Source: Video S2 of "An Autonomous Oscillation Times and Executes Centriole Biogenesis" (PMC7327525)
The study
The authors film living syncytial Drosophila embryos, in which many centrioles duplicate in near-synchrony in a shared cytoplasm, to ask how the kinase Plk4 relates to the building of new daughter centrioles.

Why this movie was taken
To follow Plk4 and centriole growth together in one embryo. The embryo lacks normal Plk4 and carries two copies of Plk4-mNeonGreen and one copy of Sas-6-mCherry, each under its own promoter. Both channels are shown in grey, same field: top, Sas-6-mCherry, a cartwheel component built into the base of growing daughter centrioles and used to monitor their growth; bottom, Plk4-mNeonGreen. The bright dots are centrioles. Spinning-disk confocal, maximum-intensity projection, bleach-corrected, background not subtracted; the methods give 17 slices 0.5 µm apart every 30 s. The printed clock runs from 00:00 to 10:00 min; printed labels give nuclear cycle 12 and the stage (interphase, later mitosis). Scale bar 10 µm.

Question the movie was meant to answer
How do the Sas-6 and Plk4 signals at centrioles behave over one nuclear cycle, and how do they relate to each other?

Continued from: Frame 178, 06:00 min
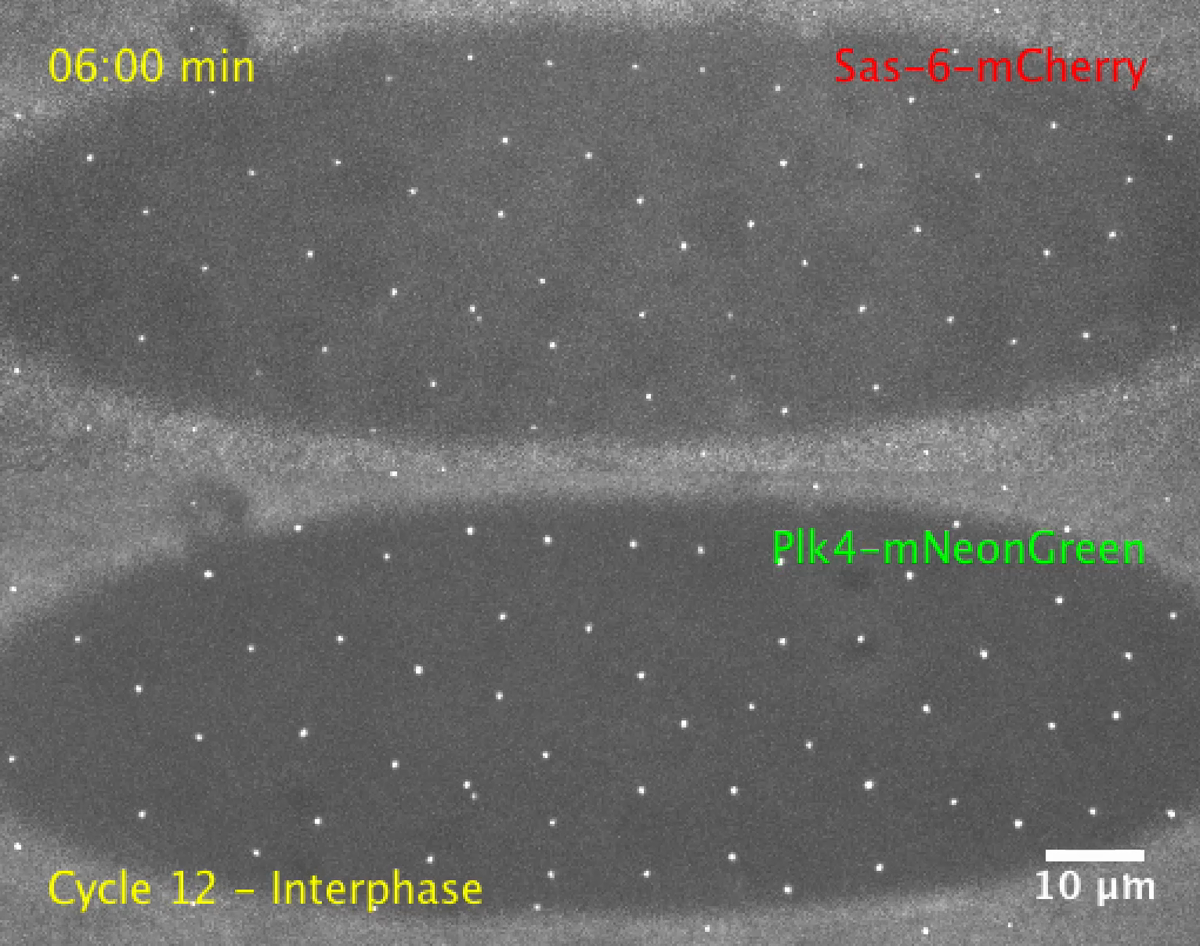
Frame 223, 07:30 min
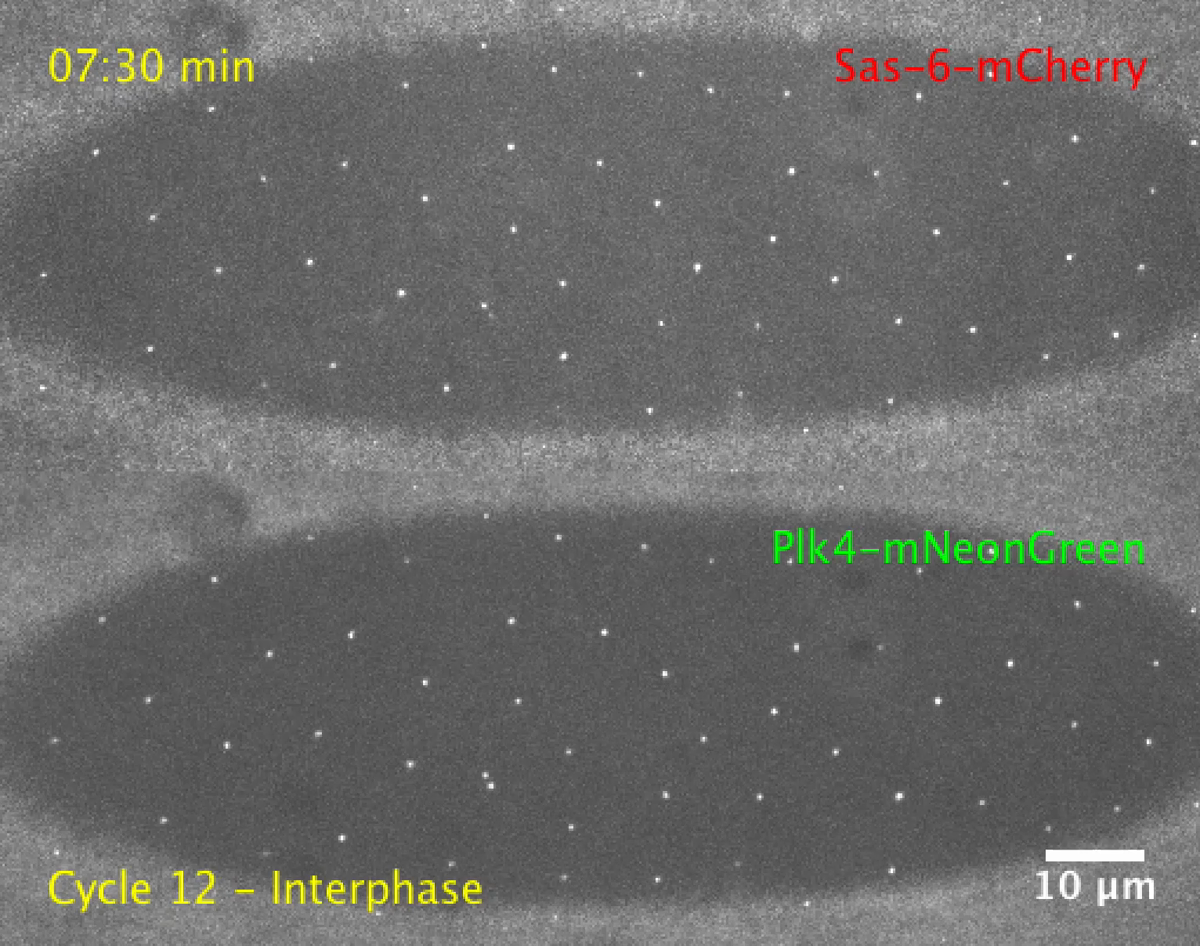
Plk4 continues to leave the centrioles before mitosis, while the Sas-6 structures persist. More than four in five Plk4 dots are dimmer again, typically by more than a third over the 90 s, so the average is now about half its peak. About a fifth of the centrioles lose more than half their Plk4 while Sas-6 at the same centriole holds or strengthens. Some dots near the embryo's edge fade in both channels, where depth probably contributes. The loss is uneven: a few Plk4 dots remain bright, so centrioles probably differ in starting load or release timing. Sas-6 shows no net change across the population. A few interior dots look stronger and as many weaker, so cartwheel growth has most likely reached a plateau, with the finished cartwheels retained as Plk4 falls.

Sisters still creep apart slightly, typically from about 8.0 to 8.4 µm, the central pair from about 7.2 to 7.8 µm. The odd doublet drifts about 2 µm together at a steady 1.3–1.5 µm spacing, which again argues against two centrioles merely passing each other. The dot with little Sas-6 now has more Plk4 than its companion, so what each dot is remains unclear.

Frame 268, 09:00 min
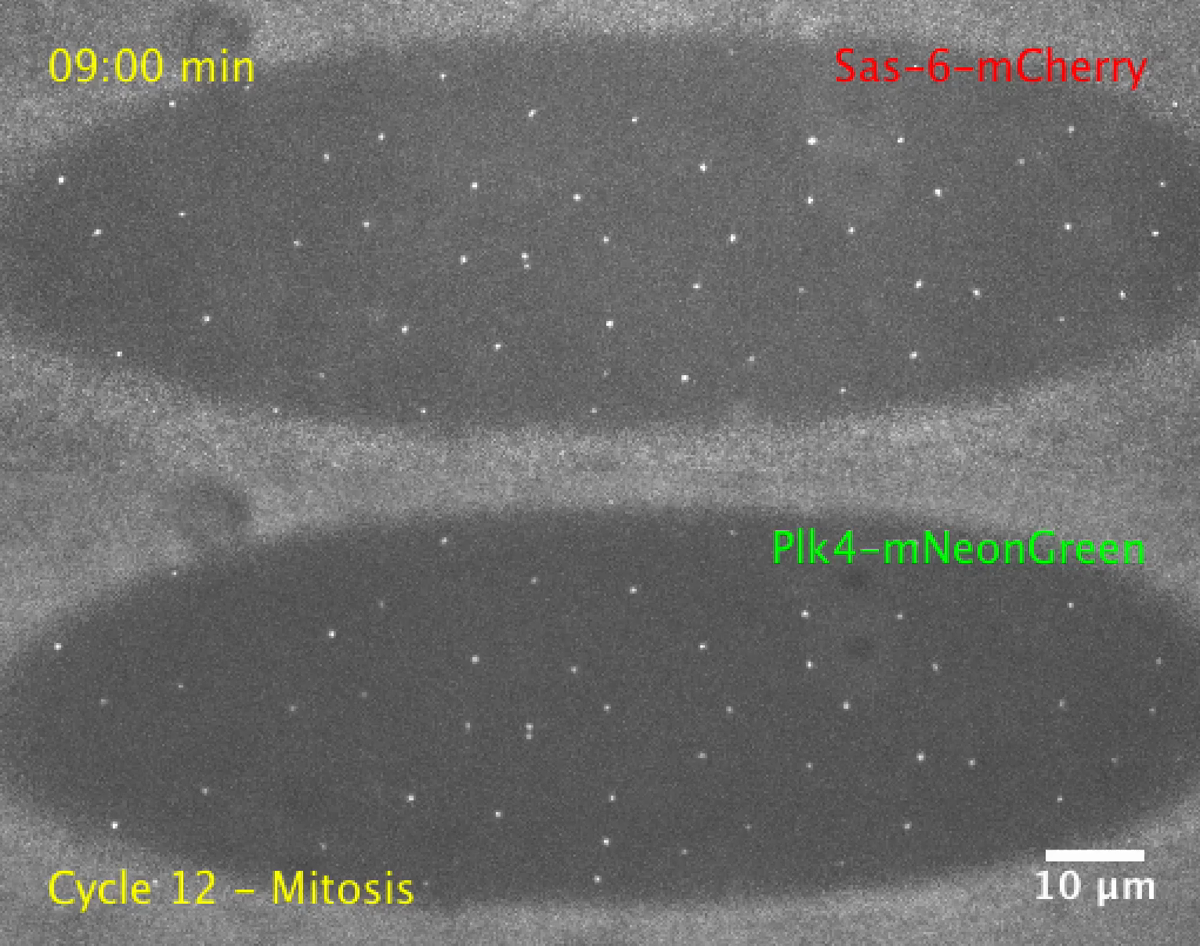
The embryo has entered mitosis with much of its centriolar Plk4 gone, while the Sas-6 cartwheels remain. Plk4 dots fall further across most of the field, including several that were bright 90 s ago, and those still trackable average about a third of the peak. The two channels split clearly at one centriole near the embryo's lower margin, where Plk4 drops to barely visible as Sas-6 strengthens. This favours Plk4 release or degradation over sinking out of focus. In other work, cartwheel growth ends before mitosis and the plateau continues into it (PMC5881511). Here Sas-6 is roughly level, at most slightly lower, as that predicts. A few centrioles still retain stronger Plk4, so loss remains asynchronous.

The centrioles stream about 3–6 µm, farther at one end of the embryo than the other. At the same time the sisters begin to move apart again: the central pair goes from about 7.8 to 9.4 µm, and other tracked pairs gain about 1–2 µm. They are probably now poles of assembling spindles being pushed outward, though no spindle is labelled. The odd doublet travels about 6 µm together at roughly 1 µm spacing, so the two dots are probably physically linked, and Sas-6 is now clearer in the weaker one.

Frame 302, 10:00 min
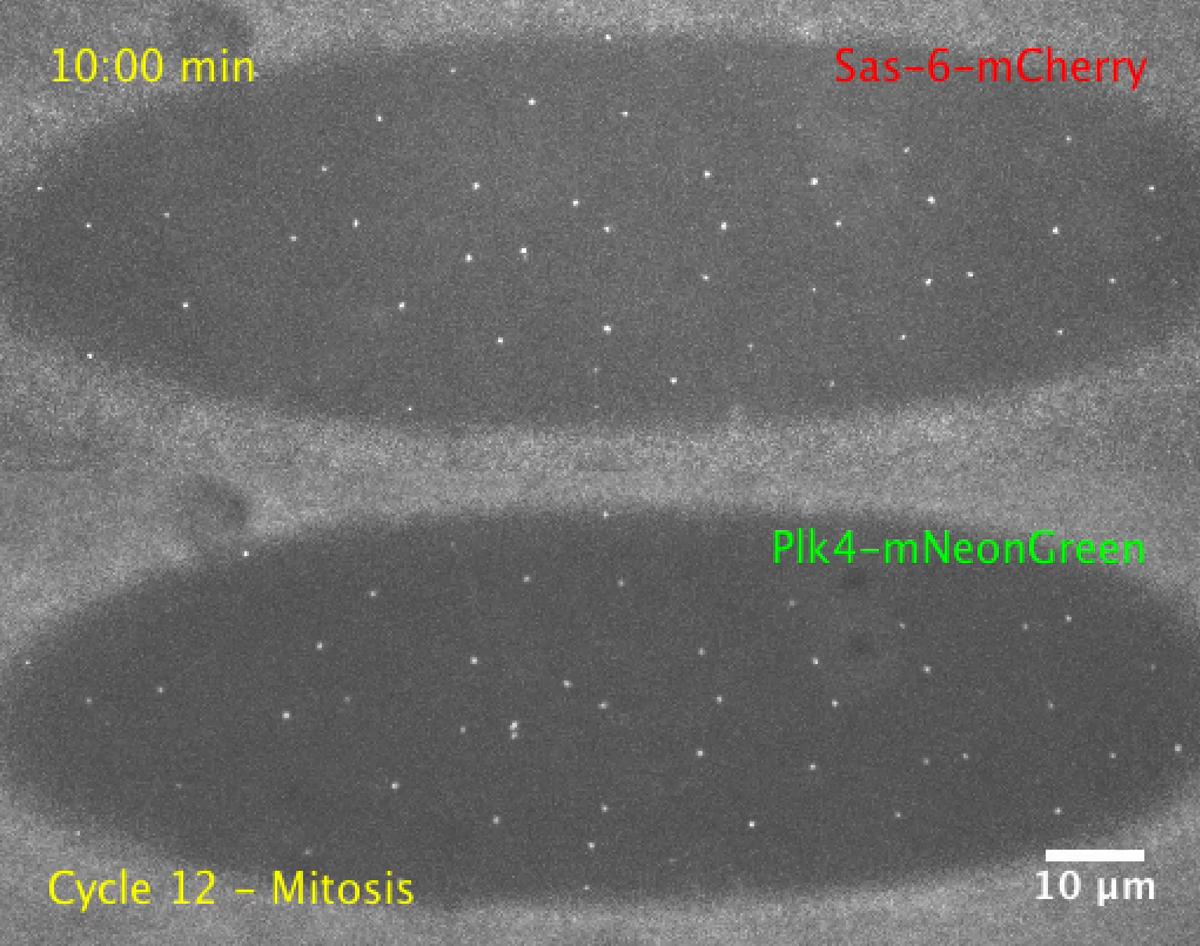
The probable spindles are lengthening together in mitosis. In Sas-6, seven of eight tracked pole pairs are about 1.5–2 µm farther apart than a minute ago, and in Plk4 the central pair goes from about 9.4 to 10.5 µm. Typical spacing is now close to 10.5 µm. In other work, cycle 12 spindles hold about 10 µm before anaphase and then gain about 5 µm more (PMC3080273). The poles are therefore probably reaching metaphase length, although the first part of anaphase cannot be excluded without labelled chromosomes.

The overall loss of Plk4 is ending, and some centrioles may already be regaining it. Plk4 still fades at many, but at about nine of the thirty or so that could be followed it is clearer than a minute ago while Sas-6 is unchanged or fainter, so focus alone is an unlikely cause. In other work, Plk4 is lowest at metaphase and rises again later in mitosis (PMC5881511); this could be early reloading, though noise between slices is possible. Sas-6 dots mostly persist with no collective rise and slightly weaker on average, as expected if cartwheels are retained after growth stops and some sink in depth. One bright centriole fades in both channels, so it probably sank. The doublet keeps its 1 µm spacing, but its weaker member's Sas-6 is now barely visible, so its earlier gain was not lasting.

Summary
In this shared cytoplasm, centrioles separate and duplicate almost together: Plk4 loads on mothers and promotes Sas-6 recruitment, which builds each daughter's cartwheel (known from other work). At 00:00 Plk4 already marked essentially all visible centrioles, mostly in pairs about 2–5 µm apart. From 00:00 to 02:00 sisters moved apart quickly, probably around nuclei driven by motors, then slowed by 03:30–04:30 at typically 7–7.5 µm. Plk4 kept rising during this movement, by about 40% to a peak near 03:00, and the initially fainter sisters gained most. It held until about 04:30, fell through 06:00 and 07:30 while still in interphase, and reached about a third of its peak by 09:00. Sas-6 rose slowly, by about a third, mostly from 02:00 to 05:30, then levelled off and largely persisted. In mitosis the sisters, now probably spindle poles, moved apart again, from about 8.5 µm at 07:30 to about 10.5 µm at 10:00, close to the metaphase length of cycle 12 spindles (PMC3080273). At 10:00 Plk4 was low, with possible recovery at some centrioles.

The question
Plk4 behaves as a pulse: it rises from 00:00 to about 03:00, holds to 04:30, and falls from then to 09:00. Sas-6 behaves as a ramp and plateau: it climbs while Plk4 is high, stops climbing at about 05:30 as Plk4 starts to drop, and is retained afterwards. The relationship is therefore sequential, and the Plk4 fall cannot be a focus effect because Sas-6 at the same centrioles does not follow it. The start of the Plk4 rise lies before filming, and the brightest dots in both channels are clipped in the display, so the true rises are probably larger. This movie shows one cycle only; the study's companion film of another Plk4-mNeonGreen embryo repeats the rise and fall in cycles 11 to 13, with the next rise starting late in mitosis. Correlation alone cannot show that Plk4 loss ends growth; other work finds that Plk4 activity sets both the rate and the period of growth (PMC5881511).

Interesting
1. Sister centrioles start with unequal Plk4, typically differing by a third, and become nearly equal by 02:00. In these embryos older mothers carry more Asl and younger ones keep adding it through S-phase (PMC4046630), so younger mothers may load Plk4 later. I am fairly sure of the initial inequality, less of how complete the equalising is, since bright dots are clipped, and unsure of the cause. Tracking both sisters in three dimensions with labelled Asl and an age marker would test it.

2. One centriole dot has no partner at 00:00 and about twice the average Sas-6. It starts to look double by 02:00, resolves at 04:30 and then travels at about 1–1.5 µm spacing to 10:00, while ordinary sisters lie 7–10 µm apart. It could be a failed separation, a prematurely disengaged daughter or a Plk4 assembly beside a centriole. Its persistence and single origin are fairly certain, its identity is not. Labelling Asl, microtubules and nuclei, followed by correlative electron microscopy, could distinguish these.

3. Plk4 loss is uneven despite the shared cytoplasm: at 07:30 a few dots remain bright beside dim ones. Local release timing or starting load may differ. I am moderately confident in this; tracked decay curves, photobleaching recovery and kinase-activity mutants could test the cause.

